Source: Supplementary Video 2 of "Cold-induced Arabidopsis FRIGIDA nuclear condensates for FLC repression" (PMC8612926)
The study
The authors ask how temperature affects FRIGIDA (FRI), a nuclear protein of Arabidopsis thaliana that activates the floral repressor gene FLC, and how this relates to FLC activity when temperatures fluctuate as they do in autumn.

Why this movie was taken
It is one of two live recordings made on a temperature-controlled confocal stage to follow FRI during temperature shifts. Seedlings expressing FRI fused to GFP (green, reports where the FRI protein is) had 1 week of cold (5 °C), then 3 h in the warm (20 °C), and were then filmed with the stage at 4 °C. The view is of living root-tip cells, in a single green channel and a single panel. Each frame is a maximum projection of 12 planes 1 µm apart, taken about every 20 min for about 6 h. The printed clock appears to be hours:minutes, from 00:00 (temperature lowered to 4 °C) to 06:20; some movie frames are repeats. 40× water objective. Scale bar 5 µm.

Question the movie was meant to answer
Does the amount or distribution of FRI–GFP signal in the nuclei change over time at 4 °C after a warm spell, and if so, how and when?

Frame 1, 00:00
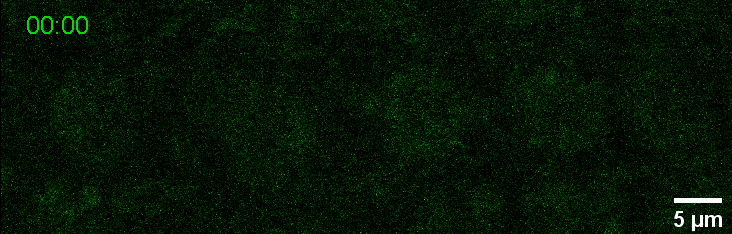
These are living cells of an Arabidopsis root tip, whose nuclei contain FRIGIDA fused to GFP. FRI is a coiled-coil scaffold protein. In other work, it assembles with partners such as FRL1, SUF4, FLX and FES1, and this complex recruits chromatin-modifying and transcription machinery to FLC. The FLC protein in turn represses flowering activators such as FT and SOC1. Prolonged cold counteracts this activation, as FLC is shut down and then stably silenced by Polycomb complexes during vernalization. Autumn temperatures swing, though, so FRI's response to short warm and cold spells could shape how firmly FLC is turned down. Here, seedlings had a week at 5 °C and 3 h at 20 °C, and the cold is now returning.

At this starting point, FRI–GFP is sparse and dispersed. It forms only faint, grainy patches about 8–10 µm across, probably nuclei in a row of cells, barely above the background. A few small areas are slightly brighter, but none is a distinct, compact focus. The signal is so weak that small clusters could be hidden in the noise. From here, FRI could stay dispersed, change in abundance, or gather into local assemblies; a rise in total nuclear signal would suggest accumulation, while bright spots alone could come from redistribution.

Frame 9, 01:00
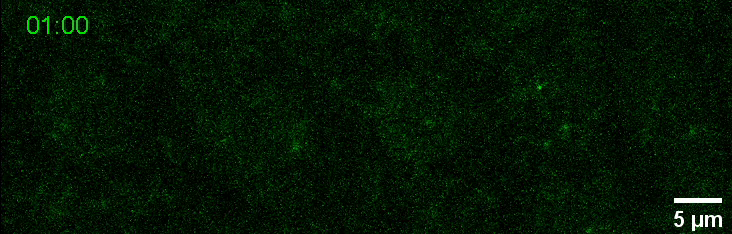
FRI is beginning to gather into small local assemblies within the first hour of returning cold. By 40 min, the first time point after the start, one nucleus holds three compact FRI–GFP spots, each about half a micrometre across and within about 7 µm of each other. At 1 h they are still there in nearly the same arrangement, so they are unlikely to be noise. Two cells along, another nucleus has a fainter spot at 40 min that is sharper at 1 h. Weaker spots elsewhere are less certain. Most FRI still seems dispersed, but the nuclear haze has not risen and is perhaps a tenth weaker than at the start.

That favours existing FRI molecules clustering, probably through multivalent contacts between its coiled-coil and disordered regions and its partners, perhaps strengthened by cold. Local accumulation of new or stabilised FRI remains possible. Whether these spots hold FRI at FLC or away from it cannot be told, because the locus is unlabelled.

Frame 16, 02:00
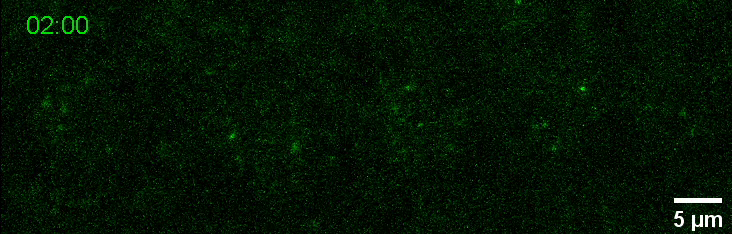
FRI is now clustering across the row of cells rather than mainly in one nucleus, so these cells probably share a response to the returning cold, though each proceeds at its own pace. By 1:40 all five nuclei hold at least one FRI–GFP spot, faintest in the end cells. One assembly barely visible at 1 h became distinct by 1:40 and is still there at 2 h, while an established one about 6–7 µm away has held its position. In the middle nucleus, a spot that appeared by 1:20 has been joined by others.

The nucleus that clustered first still carries about three assemblies, one now the brightest in view. They have shifted by up to roughly 4 µm, with opposite sides moving in opposite directions, which could reflect rotation of the nucleus; 20-min sampling leaves spot identities uncertain.

The dispersed haze has meanwhile dropped to little more than half its starting level above background. That fits recruitment of existing FRI into the assemblies, although bleaching or FRI breakdown would also thin the haze.

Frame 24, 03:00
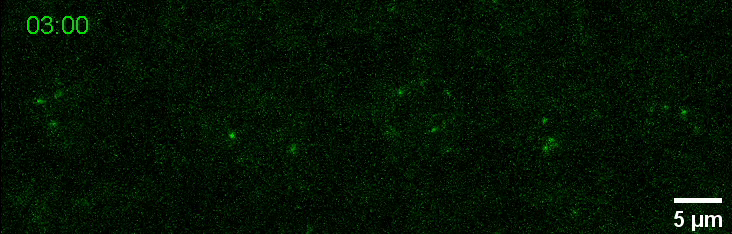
FRI is continuing to condense into assemblies in all five nuclei of the row, and the cells that lagged are catching up. In one end cell, blurred patches at 2 h have sharpened into three compact FRI–GFP spots within about 3 µm of each other. The other end cell now has a clear spot with fainter companions. The number of clear spots has hardly grown since 2:20, so the later gain is mostly brightening.

Stability differs between nuclei. One pair about 6–7 µm apart has barely moved, so these assemblies are long-lived, probably anchored to chromatin or held by a stationary nucleus. In the nucleus that clustered first, the brightest assembly shifted and looked diffuse by 2:20, then could no longer be found there. By 2:40 two spots lay side by side, and by 3 h they were about 1 µm apart. That assembly may have moved to join another, or dispersed.

The haze has fallen to roughly half its starting level while the assemblies gained, as expected if FRI moves from one pool to the other, though bleaching or breakdown may contribute.

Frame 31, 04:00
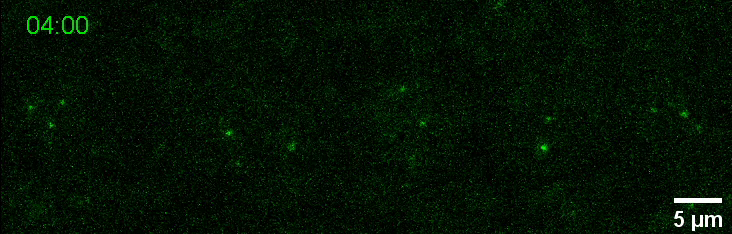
FRI has shifted from forming many new assemblies to maintaining and consolidating those it has. In the nucleus that clustered first, the two close FRI–GFP assemblies became a single bright one by 3:20. It was still single at 4 h, while a fainter companion remained 2–3 µm away. Its total signal matches that of the two together at 3 h, and its peak is nearly twice as bright. Loss of one member is therefore unlikely, and overlap at different depths would not add brightness in a maximum projection. Coalescence, as liquid-like condensates do in other systems, fits best, although two assemblies stacked very closely in depth could look alike.

Two cells along, the long-lived pair again barely moved; a faint companion seen near one member until 3 h was lost at 3:20 and visible again from 3:40. One end cell kept its three assemblies, two of which drifted from about 2 to 3 µm apart. The middle nucleus remained changeable: weaker spots blurred or faded, leaving two clear ones.

The haze is now nearly steady at somewhat under half its starting level, so net transfer into assemblies has probably slowed.

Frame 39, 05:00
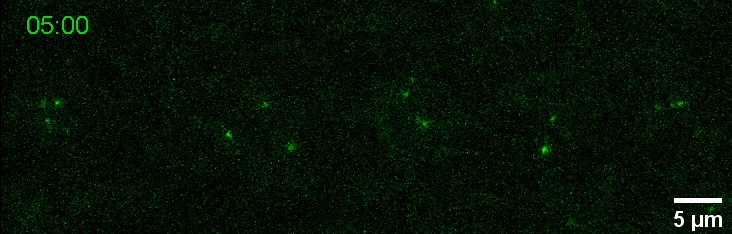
FRI assemblies now seem close to a balance: established ones are maintained while smaller ones still form, move and fade. The long-lived FRI–GFP pair kept its spacing, but its faint companion came within about 1.5 µm of one member by 4:20, then disappeared, so it may have joined it or dissolved. A small assembly appeared 4–5 µm from both members by 4:40 and persisted at 5 h. It may be newly nucleated, or it may be the companion after a long move.

In the first-clustering nucleus, the bright assembly has stayed single since 3:20, which strengthens coalescence. An end cell shows a contrasting case: a faint spot and the cell's brightest one, about 2.3 µm apart at 4:20, lay only 0.7–0.8 µm apart at 4:40 and 5 h, yet stayed distinct. In the other end cell, two assemblies came from about 3 to 1.5 µm apart while one dimmed. The middle nucleus's spots blurred, then one sharpened again, perhaps by moving in depth.

Nuclear haze changed little, so exchange with the remaining dispersed FRI could sustain the assemblies.

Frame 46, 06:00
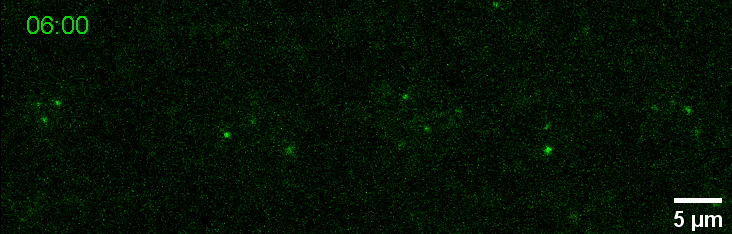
After six hours of returned cold, FRI assemblies persist in all five nuclei, with no new round of clustering, so the balance seen at 5 h largely holds. The FRI–GFP pair again kept its spacing, while the small assembly in that nucleus shifted about 2–3 µm per step after 5:20 and had dimmed again by 6 h. Whole-nucleus rotation in the plane would move the pair too, so this small assembly is probably less tethered to chromatin, unless a different one formed nearby.

Close assemblies separated rather than merged in both end cells. In one, two came within about 1.1 µm at 5:20, then separated to about 2 µm. In the other, the two spots that had been under 1 µm apart were about 1.6 µm apart by 5:40, while a faint spot nearly lost at 5 h was visible again from 5:20. In the first-clustering nucleus, the bright assembly remained single.

Haze stays low and nearly steady, so there is no sign of a growing dispersed FRI pool. If these assemblies lie away from FLC, holding FRI there could limit its reactivation after warm spells, but only labelling the locus would test this.

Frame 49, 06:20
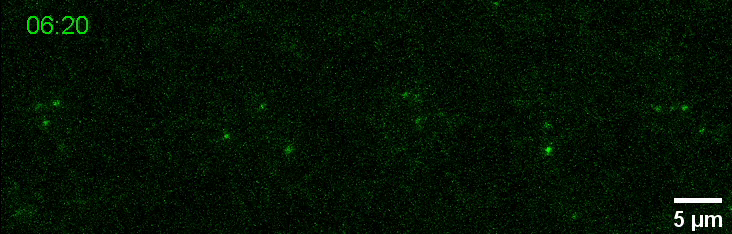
FRI ends the recording with its assemblies maintained in all five nuclei, and no new wave of clustering appears at 6:20. The nucleus that clustered first keeps its bright FRI–GFP assembly and the companion about 2.5 µm away. The long-lived pair also holds its spacing, while the small mobile assembly beside it seems to have moved another 2 µm and sharpened. If it is the same one, its dimming at 6 h was not the start of dissolution and may have been a move in depth. The middle nucleus again looks changeable, as its spots shift by up to about 1 µm, dim and blur, which could be rotation, focus or partial dispersal.

Over the whole film, returning cold was followed by clustering within the first 40 min, spread to all five nuclei by 1:40, brightening until about 3 h, then turnover around a plateau. The haze fell by more than half, mostly in the first 3 h. That fits redistribution of existing FRI, with bleaching or breakdown probably adding to the loss. This movie alone cannot show that cold was the cause, or whether the assemblies sequester FRI from FLC.

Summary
FRI is a nuclear scaffold that, with its partners, activates the floral repressor FLC; prolonged cold counteracts this. In these root-tip cells, after a week of cold and 3 h of warmth, FRI–GFP began as faint, dispersed haze without distinct foci (00:00). After return to 4 °C, FRI gathered into compact assemblies of about half a micrometre, first in one nucleus by 00:40, and in all five nuclei of the row by 01:40. Their number levelled off by about 02:20 and their total signal by about 03:00. By 03:20 two assemblies in the first-clustering nucleus had become one spot with their combined signal, probably by coalescence. Established assemblies then persisted to 06:20, while smaller ones appeared, moved or faded. Meanwhile the nuclear haze lost more than half its signal above background, mostly in the first three hours. Existing FRI therefore probably moved from a dispersed pool into assemblies held together by multivalent contacts, with bleaching or breakdown also thinning the haze. In principle this could limit the FRI available to activate FLC, a model discussed in other work (PMC13170208), but neither FLC nor its activity was followed here.

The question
Yes for distribution: FRI–GFP changes from dispersed to concentrated in a few nuclear assemblies at 4 °C. None is distinct at 00:00; the first appear by 00:40, all five nuclei have at least one by 01:40, and they remain to 06:20. The movie answers this part clearly for these cells. For amount, it shows no sign of a rise: spot signal increases, but haze falls, and total projected nuclear signal drops by about a third. How much of that is real FRI loss is open, because bleaching is uncorrected and maximum projection undercounts the haze. The movie cannot show that cold is the cause, because it contains no constant-warm control. In the companion recording, nuclei coming from cold already hold bright assemblies that fade over about 4–5 h at 22 °C. This fits loss during warmth and return in cold, but these particular cells were not seen before the shift.

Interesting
1. Each nucleus holds only about two to four clear assemblies, and one pair kept a 6.5–6.8 µm spacing for over four hours. FRI may nucleate at a few preferred, perhaps chromatin-linked, sites. Confidence is high for the stability and low for the anchoring. Labelling FLC and a chromatin marker together with FRI would test it.

2. Two assemblies apparently merged with their signal conserved, while two others lay 0.7–0.8 µm apart for at least 20 min and then separated. Merging may require contact, or assemblies may differ in material state or tethering. Confidence is moderate for the merger and low for the reason, because depth is projected. Faster three-dimensional imaging and photobleaching of single assemblies would test fusion and exchange.

3. Nuclei in the same row started clustering up to about an hour apart. Cells may differ in FRI or partner levels, cell-cycle stage or past cold exposure. Confidence is moderate, since faint early spots may be missed. Quantifying onset against nuclear FRI level, with a cell-cycle reporter, would test this.

